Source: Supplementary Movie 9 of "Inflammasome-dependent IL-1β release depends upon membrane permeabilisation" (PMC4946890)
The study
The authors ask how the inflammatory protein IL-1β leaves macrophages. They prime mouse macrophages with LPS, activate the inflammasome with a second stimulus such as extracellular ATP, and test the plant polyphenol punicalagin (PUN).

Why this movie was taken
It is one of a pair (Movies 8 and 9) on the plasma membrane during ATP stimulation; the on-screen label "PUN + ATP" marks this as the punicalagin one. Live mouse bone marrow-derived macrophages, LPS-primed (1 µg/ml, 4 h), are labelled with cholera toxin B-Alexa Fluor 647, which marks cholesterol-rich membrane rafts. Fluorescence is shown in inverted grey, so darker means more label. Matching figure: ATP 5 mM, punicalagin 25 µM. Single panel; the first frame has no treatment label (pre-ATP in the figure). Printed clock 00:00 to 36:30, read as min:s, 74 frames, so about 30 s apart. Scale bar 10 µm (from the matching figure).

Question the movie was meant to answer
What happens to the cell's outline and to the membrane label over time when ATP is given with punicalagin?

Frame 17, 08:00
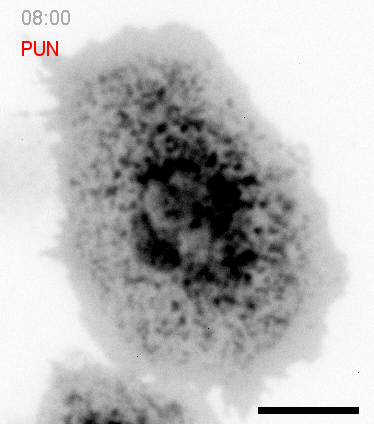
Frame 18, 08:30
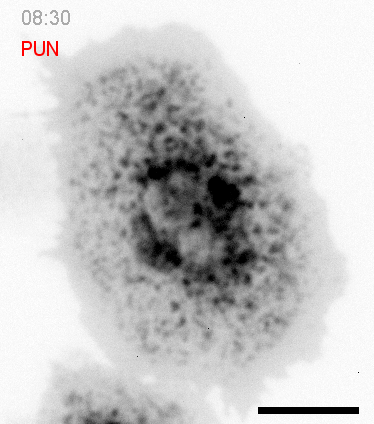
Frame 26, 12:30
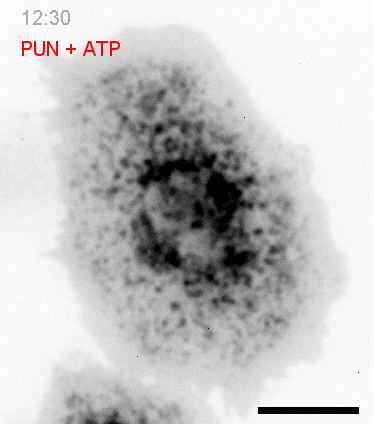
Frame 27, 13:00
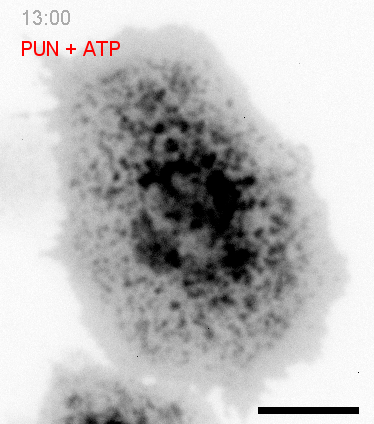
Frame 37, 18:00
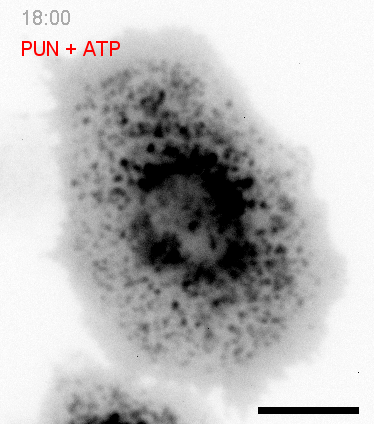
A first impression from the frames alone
Cholera toxin B signal recovers in one step about 1.5 min after the ATP label. Seen: within 30 s at 13:00 the thin veil gains more than a quarter and the neighbour about a fifth, with puncta gaining about half as much as the veil. Internal traffic revives at the same moment. A step shared by two cells suggests a change in the medium. Inference: added ATP solution may dilute or bind punicalagin or change pH or divalent ions, so both quenching and the brake on traffic partly lift. If so, ATP and punicalagin interact outside the cell, and the effective drug dose during ATP may be lower than assumed.

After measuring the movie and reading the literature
Membrane dye dimmed by punicalagin partly rebounds with ATP
In one movie, two macrophages dimmed by the pomegranate compound punicalagin regained about a quarter of their lost membrane-dye brightness within 30 seconds shortly after ATP was added, but a third, out-of-focus object did not, one of the two soon faded again, and the cause is untested.

Nothing here tests the cause: there is no buffer-only addition, no dye-in-a-tube control and no second movie with CTB, punicalagin and ATP. What can be tested is the step itself, and it is real. After punicalagin has removed 53% of the main cell's thin surface signal, one frame at 13:00 brings a 30.6% rise there and 25% in the neighbour, about eleven times normal scatter. That is 2 of 3 labelled objects in 1 movie. The third, an out-of-focus object which had dimmed as much, gains 7.6% and loses it at once. Background noise, edge width and outline are steady.

The increase is not a clean lasting recovery. The neighbour keeps only about 16% of it 3.5 min later; the main cell dips and then climbs again. The fraction of punicalagin loss returned ranges from 0.17 to 0.35 over brightness bins in the main cell and climbs from 0.21 to 0.30 in the neighbour (brightest bins clipped). Still, in unclipped pixels, places that lost most regain most, beyond brightness alone (partial r 0.59).

ATP alone (Movie 8, one movie) gives no rise; punicalagin alone (Movie 7, one movie) dims alike with no later jump, though it has a 13% jump during addition. An untreated movie jumps 46% late on (Movie 6), with background rising too. I therefore infer, without proof, a disturbance of punicalagin by the incoming ATP solution, dilution or displacement being the cheapest form. A response of the cells to ATP and an imaging disturbance remain live rivals.

Traffic does speed up for about 3.5 min, but ATP alone produces a far stronger rearrangement at nearly the same frames in Movie 8. A lifted brake is therefore unnecessary, and the 1.5 min after the label is probably delivery time.

Figure 7 of the paper does not show the step: 7b has no ATP and 7c skips to 20 min. Its quench control used Yo-Pro-1. Supplementary Figure 3E is a lookalike explained by shrinkage and focus in Movie 5. The nearest paper opened shows polyphenols lowering bound CTB signal, but not fast recovery; another found no quenching of a different dye by punicalagin, which counts against simple quenching. What is left as new is one partial rebound of unknown cause. It argues for a volume-matched addition control and does not threaten the main conclusion, since the inferred remaining dose exceeds the IC50s.

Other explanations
1. Cellular response to ATP (exocytosis, ruffling, flattening), about 25%. For: traffic and edge retraction start at the same frame; the source text says punicalagin did not block P2X7 Ca2+ entry (text only); the out-of-focus object, if a dead cell, would not respond; gain is partly transient. Against: veil gain is complete in one frame in 2 of 2 focal cells; no gain in 1 of 1 ATP-alone movie although that cell rearranges strongly.
2. Imaging jump (exposure, dye dark-state recovery, disturbance by pipetting), about 15%. For: Movie 6 jumps 46% without drug and Movie 7 jumps 13% during addition; gain partly decays. Against: in Movie 6 background also rises (5.3 to 8.0); here background, edge and area are steady and gain differs with brightness (1.31 in dim veil, 1.10 in bright areas). Clipping contributes to the lower gain in bright areas.
3. Cell shrinkage, about 2%: Movie 5 area falls 18%; here 0.5%, and the dye is on membrane.
4. Display rescaling or noise: excluded. Other or unknown: about 3%.

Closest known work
Nearest: PMC5102367 (opened). EGCG and procyanidin B2 lower pre-bound FITC-CTB on Vero cells to about 40%, read as stripping. Same: polyphenol lowers surface CTB signal by a similar amount. Differs: end-point after washing at 4 °C, no punicalagin, ATP or recovery. 
PMC11261284 (opened): tannic acid quenches silicon-rhodamine dyes but punicalagin did not; this counts against assuming punicalagin quenches AF647, a different dye family.
PMC10126245 (opened): ellagic acid and pomegranate extract inhibit toxin binding to GM1; no live imaging; punicalagin not found in passages read.
PMC4946890 (source, opened): reversibility on washout, not with ATP.
Left as new: only a fast partial rebound of the dimmed CTB signal at ATP arrival, n=1 movie. No match in 10 searches, titles and abstracts only.

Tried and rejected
Lamp/display step; refocus at frame 27; drift; Movie 5/Supplementary Figure 3E as a replicate; traffic as evidence of drug release (weakened by Movie 8); uniform multiplicative gain; a single constant returned fraction (my first version said 0.28-0.30 in all bins, which was wrong: 0.17-0.35); lasting recovery in both cells (wrong for the neighbour); the ATP label as true arrival time (doubtful).

